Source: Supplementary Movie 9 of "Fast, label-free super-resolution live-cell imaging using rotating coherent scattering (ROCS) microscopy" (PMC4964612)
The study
The authors build a microscope that images living cells without any label, using scattered laser light (488 nm). The beam strikes the coverslip at a shallow angle (total internal reflection), so only the part of the cell close to the coverslip is lit. The reflected beam is blocked, giving a dark background. They test it on mouse macrophages and helical bacteria.

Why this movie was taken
It belongs to a set of four control films comparing living with fixed cells, and a rotating beam with a beam held at one angle, to separate signal from the cell from artefacts of the optics. This one shows an untreated, living J774 mouse macrophage with the beam swept through a full circle during each exposure. Single greyscale panel, no dye: bright means strong scattering, from local changes in refractive index. Exposure 50 ms, camera rate 20 Hz; the printed clock runs from 0.00 to 5.00 s over 51 frames, so about 0.1 s per frame shown. Scale bar 5 µm.

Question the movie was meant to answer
Does the scattering pattern of a living, untreated cell change over a few seconds, and if so, in which parts of the image?

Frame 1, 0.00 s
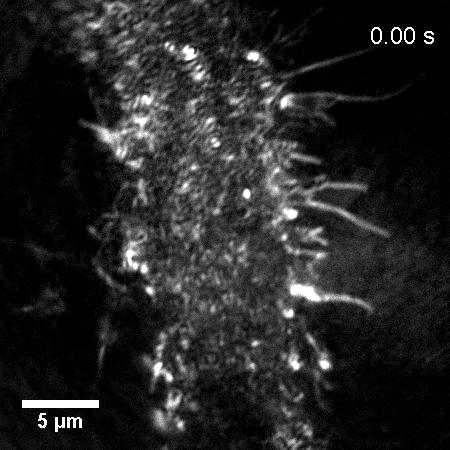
A living J774 macrophage is pressed against the coverslip, and the evanescent light reaches only its lowest few hundred nanometres: ventral membrane, actin cortex, and whatever organelles lie just above. Macrophages survey their surroundings with filopodia, thin membrane tubes around bundled actin, while actin turnover, myosin pulling, vesicle traffic and thermal motion keep the cortex and cytoplasm restless. All of these shift refractive index locally, so the film asks where scattering changes within 5 s; fixation, in the companion films, should stop most of the active and much of the passive motion.

At this moment the cell is spread as a band roughly 10 µm wide, well attached and unevenly polarised in its protrusions. One flank extends many slender processes, several about 5 µm or longer and some apparently forked; the other carries shorter, branched ones and a tapered spike. These are probably filopodia, though some could be retraction fibres, which a still cannot distinguish. The ventral interior is densely granular, with scattered compact bright bodies that may be vesicles, lysosomes or granules, and bright spots at protrusion bases that could be adhesions or dense actin. Because coherent light from neighbouring structures interferes, not every grain is a separate object. Motion cannot yet be judged.

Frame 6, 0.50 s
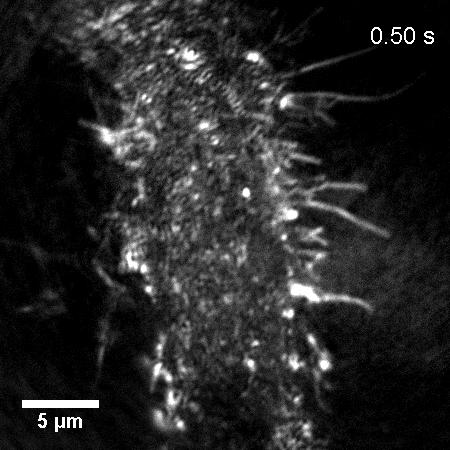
The macrophage's interior is already restless, while its protrusions hold still. By half a second the grain at the broad end resembles its starting pattern least (correlation about 0.6), mid-cell grain somewhat more (about 0.7), and the area behind the tapered spike stays closest (nearly 0.9), although its bright patch reshapes into a loop. The long processes keep their shape and position, ruling out stage drift. Vesicles, other organelles and cortex are probably being jostled by thermal motion, motors and actomyosin; because scattered waves interfere, shifts of roughly 100 nm can change the pattern, so new grains need not mean new structures or long-range transport.

The compact bright body in mid-cell stays within 0.1 µm of its start and a nearby paired spot persists, perhaps organelles held in dense cytoskeleton. A short forked process beside the spike changes to a hook as one limb dims, so that limb may have bent or lifted from the glass. Filopodial tips elsewhere advance at about 0.1–0.2 µm/s (U2OS cells, PMC11527427), which would barely show over this interval, so stillness does not make the long processes inactive.

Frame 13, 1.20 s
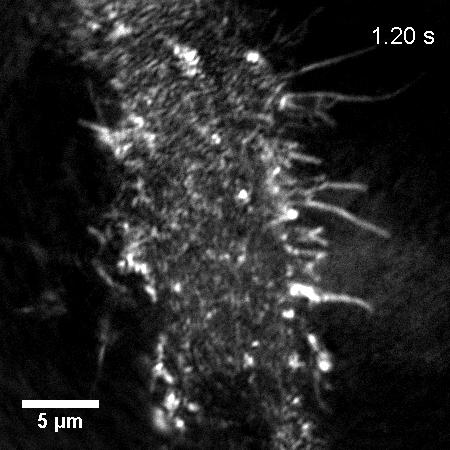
The macrophage's contents keep shuffling near the membrane while its long processes stay anchored, and the mid-cell body is now seen to be mobile. It moves about 0.2 µm over 0.7 s, spread through the interval in several small displacements. That suits a vesicle or granule wandering in the crowded cortex; a cage or a brief motor pull is possible, but one displacement cannot tell them apart.

At the spike flank, just beyond the short forked process, a compact body brightens in place from about 0.8 s and stands out clearly by 1.1 s. A vesicle or membrane fold settling toward the glass, or a local actin or adhesion patch forming, would each do this.

At the broad end, the bright cluster gathers into a compact mass by 1.0 s, then lengthens into an oblique streak by 1.2 s, probably several organelles or membrane folds shifting relative to one another, though interference or movement in height could contribute. The loop behind the spike breaks up while the spike holds, and one long process dims at its base without its shaft moving, suggesting local change there, not retraction.

The short process looks forked again, so its earlier hook was reversible.

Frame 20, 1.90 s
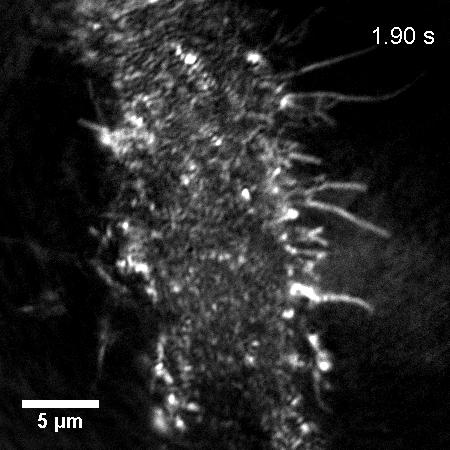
The macrophage keeps remixing its ventral cytoplasm inside a steady outline: the grain over the cell body alters from frame to frame and is partly replaced within a second, while the long processes neither grow nor retract measurably. The mid-cell body reverses its earlier excursion. It moves about 0.17 µm back toward the long-process flank between 1.4 and 1.6 s and lies within 0.1 µm of its original site by 1.9 s. This return fits back-and-forth wandering or an elastic tether better than transport in one direction.

At the broad end, the streak shrinks to a compact spot by 1.6 s, then partly regains its tail. Its earlier lengthening was therefore reversible, more like organelles or membrane fluctuating in position or height than lasting rearrangement. The nearby paired spot alternately splits and merges without leaving, as interference between close scatterers would produce.

The compact body on the spike flank keeps brightening without moving, so it is no brief flicker. The short fork beside it loses one limb again from about 1.4 s. The spike's bright base, steady until about 1.8 s, begins to extend inward at 1.9 s while its shaft holds; local actin, membrane or vesicle rearrangement could each start this.

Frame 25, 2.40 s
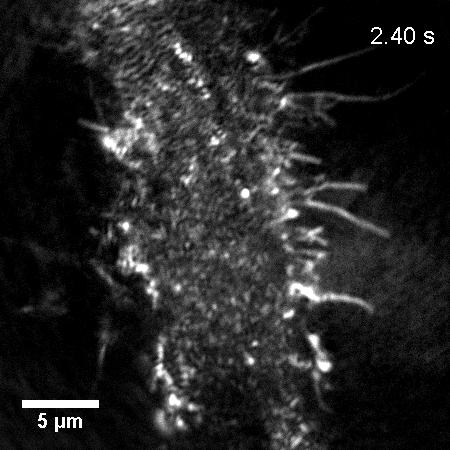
The macrophage now rearranges the root of its spike. Between about 1.9 and 2.1 s the bright mass at the base shifts roughly 0.3–0.4 µm inward along the cell edge and stays there to 2.40 s, leaving the shaft as a separate thin bar that does not move. Cortex or membrane pulling back from the spike's root could do this, as could a vesicle or adhesion-associated structure sliding along the edge; brightening of one scatterer as its neighbour dims would look similar.

The mid-cell body, which moved out and back earlier, stays within about 0.1 µm of one place for this half second while the grain around it changes. Caging or simply slow wandering would allow that.

At the broad end, the compact spot lengthens again, and by 2.40 s it is a row of beads with more spots beyond it along the same line. Several vesicles lined up on a cytoskeletal track or membrane fold could do this, but interference can also bead one elongated scatterer. The paired spot briefly breaks into parallel stripes at 2.2–2.3 s, an interference-like form. Near the long-process flank, thin wavy lines persist inside the cell, probably actin bundles or membrane ridges, showing that some of the ventral cortex is stable.

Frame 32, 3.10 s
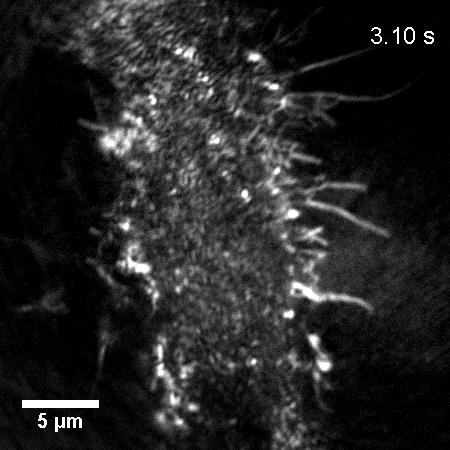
The macrophage keeps stirring its ventral contents between fixed points. The mid-cell body has wandered only about 0.1 µm around one place since about 1.6 s. Such a rest agrees with caging, but slow random motion could also give it. A small tail beside it appears, fades and returns, probably a neighbouring scatterer or interference.

The beaded row at the broad end briefly joins into a longer line at 2.50 s, then breaks into separate clusters near their original sites, more like local rearrangement than cargo travelling along a track. At 2.50 s a thin line several µm long also seems to link the paired spot to the stable lines by the long-process flank. Grains already present a frame earlier make up part of it, so chance alignment is as likely as a filament or fold.

From about 2.7 s, scattering concentrates into a compact spot near a long process's base, roughly doubling by 3.0 s and persisting. A vesicle settling near the membrane or local membrane reshaping could explain it; no arrival is seen. Toward the narrow end, the thick bright root of another long process thins by about a tenth and opens around a dark core while its shaft holds, perhaps membrane or adhesion remodelling. The patch behind the spike becomes lumpier.

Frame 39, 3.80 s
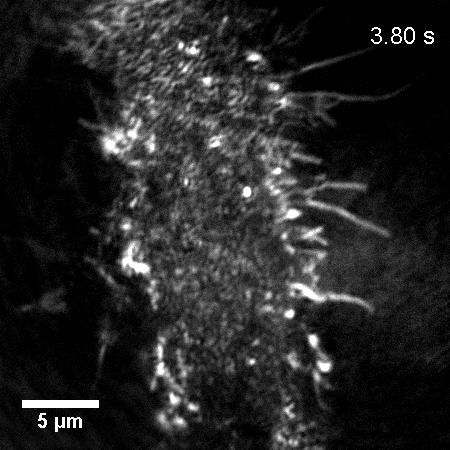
The macrophage's mid-cell body leaves its resting place after about two seconds. It holds position until about 3.5 s, then shifts roughly 0.15 µm toward the broad end and slightly toward the long-process flank, mostly between 3.6 and 3.7 s. At the same time it becomes rounder and brighter and loses its tail. A granule hopping between pockets of the cortical actin mesh could do this, but the step is no larger than a randomly wandering granule would sometimes make. The change in shape means some of the step may come from a neighbouring scatterer merging optically with it, or from a move toward the coverslip.

Behind the spike, the lumpy patch gathers by 3.6 s into a brighter base and short arm, probably vesicles or membrane regrouping. The base stays displaced inward from the shaft, and the shaft dims where it joins the cell, so that join may be thinning or lifting from the glass. The paired spot briefly forms a ring, merges and splits again without leaving its site. The compact body on the spike flank remains bright and fixed. The long processes keep their positions, so cytoplasmic motion still outpaces visible remodelling of the protrusions.

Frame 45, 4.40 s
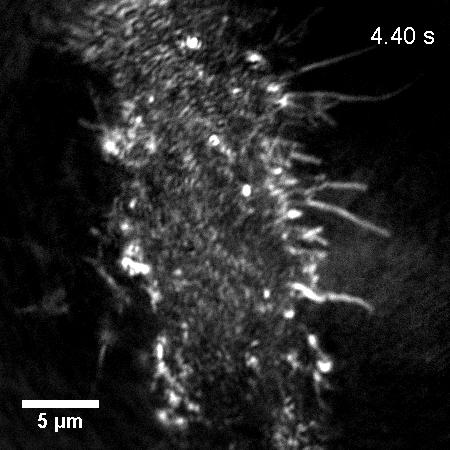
The macrophage's mid-cell body does not settle fully after its last step. It remains round and bright but moves about another 0.1 µm toward the broad end over 0.6 s. Because it does not return with its change of shape, momentary overlap with a neighbour cannot explain the whole step, though a lasting change in its scattering could contribute. Slow wandering, a deforming cage or a weak pull all remain possible.

The paired spot becomes a small ring or crescent from about 4.2 s and holds that form, with a short row of grains toward the long-process flank. A vesicle seen by its rim could look like this, but so could interference between close scatterers. At the broad end, the separate clusters gather into one compact spot, again reversing their earlier spreading. The long process that had dimmed at its base brightens there again by about 4.1 s, so part of that change was reversible too.

Behind the spike, the arm breaks up while the base stays bright. The thin oblique line inside the cell, near the long-process flank, has kept its place throughout. It could be an actin bundle anchored in the cortex, or a membrane ridge. The long processes still do not measurably move.

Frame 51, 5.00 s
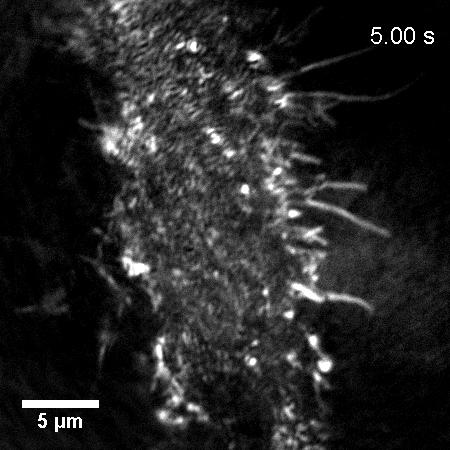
The macrophage ends the film as it began, stirring its ventral contents inside an anchored outline. The compact body on the spike flank, bright since about 1 s, loses about half its remaining contrast between 4.4 and 5.0 s without moving away, as a vesicle or membrane patch lifting from the glass, or a local structure disassembling, would. The ring seen earlier opens from about 4.7 s and becomes two adjoining lobes by 5.0 s, which weakens the reading of a single vesicle seen by its rim and favours close scatterers interfering. Beside it, the row of grains condenses into a compact spot. The broad-end body stays compact until about 4.8 s, then regains a separate companion.

Between these sites, a small spot brightens at 4.5 s, stays for about 0.3 s and is lost by 4.9 s; a vesicle briefly approaching the membrane could do this, without evidence of fusion. The mid-cell body drifts on by about 0.1 µm and ends about 0.3 µm from its start.

The long processes' tips have moved less than about 0.1 µm in 5 s. At elongation rates measured elsewhere, 0.1–0.16 µm/s (U2OS cells, PMC11527427), they would have grown by 0.5 µm or more, so they are truly static here. Scattering therefore changes mainly over the cell body and along its edges; the film alone cannot say how much of that needs metabolism.

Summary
The macrophage kept its ventral cytoplasm and membrane in motion while its long protrusions stayed anchored. Thermal motion, motors and actomyosin probably all contribute, and interference makes small shifts look large. Turnover was uneven: at the broad end the pattern lost about half its correlation within 0.2–0.5 s, mid-cell grain took about 1 s, and the edges several seconds.

The compact mid-cell body moved out about 0.2 µm by 1.2 s, returned near its start by 1.6–1.9 s, stayed there until 3.5 s, then moved toward the broad end, ending about 0.3 µm from its start. Its displacements are no larger, and its rests no longer, than a random walk would often give. The broad-end cluster repeatedly lengthened, beaded and regrouped. Slower changes ran along the edges: the spike's bright base shifted inward at 1.9–2.1 s and stayed there, and a compact body on the spike flank brightened from 0.3 to 2.4 s, then faded from about 3.5 s. The long processes showed no measurable growth or retraction.

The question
Yes: scattering changes within seconds, over the whole cell body and fastest at the broad end. Edge clusters, short processes on the spike flank and bright clusters at the narrow end also rearrange, more slowly. The long processes keep their positions, with tips steady to less than about 0.1 µm, ruling out stage drift. Other work also found most adherent J774 filopodia static beside a much livelier cortex (PMC8975811).

The companion films help with the cause. A fixed cell under the rotating beam keeps its pattern almost unchanged (correlation at least 0.93 over 4.5 s, against about 0.2–0.3 over this cell's body), and the living-cell film with a still beam also shimmers. The changes therefore come from the living sample, not from the beam's rotation. Fixation also cross-links structures that would otherwise move passively, so these controls do not show how much motion needs metabolism.

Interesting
The mid-cell body wanders without persistent runs: one step does not predict the next. Five seconds cannot distinguish caging from free wandering. Whether such motion is active is disputed: myosin II inhibition cut vesicle diffusivity about tenfold or more in fibroblasts (PMC6125338), whereas beads in cytoplasm hardly responded (PMC2737638). Confidence is good for the motion, low for mechanism. Longer tracking with a lysosome marker, with and without ATP depletion, blebbistatin or latrunculin, would test this.

The spike's base moved about 0.3–0.4 µm inward in 0.3 s and a little further by 3.5 s, while the part of the shaft nearest the cell faded to about half. Cortex may have pulled back from the root, a vesicle may have slid along the edge, or the join may have lifted from the glass. I am fairly sure of the change, unsure of its cause. LifeAct and a membrane dye together, with height-sensitive microscopy, would separate these.

The compact body on the spike flank brightened and faded in place over about five seconds, and the thick root of one long process toward the narrow end lost about a quarter of its bright area, mostly between 2.2 and 4.1 s. Vesicle approach and departure, membrane folding or adhesion remodelling could cause either. Confidence in the changes is high. Paxillin, membrane and endocytic markers could distinguish them.

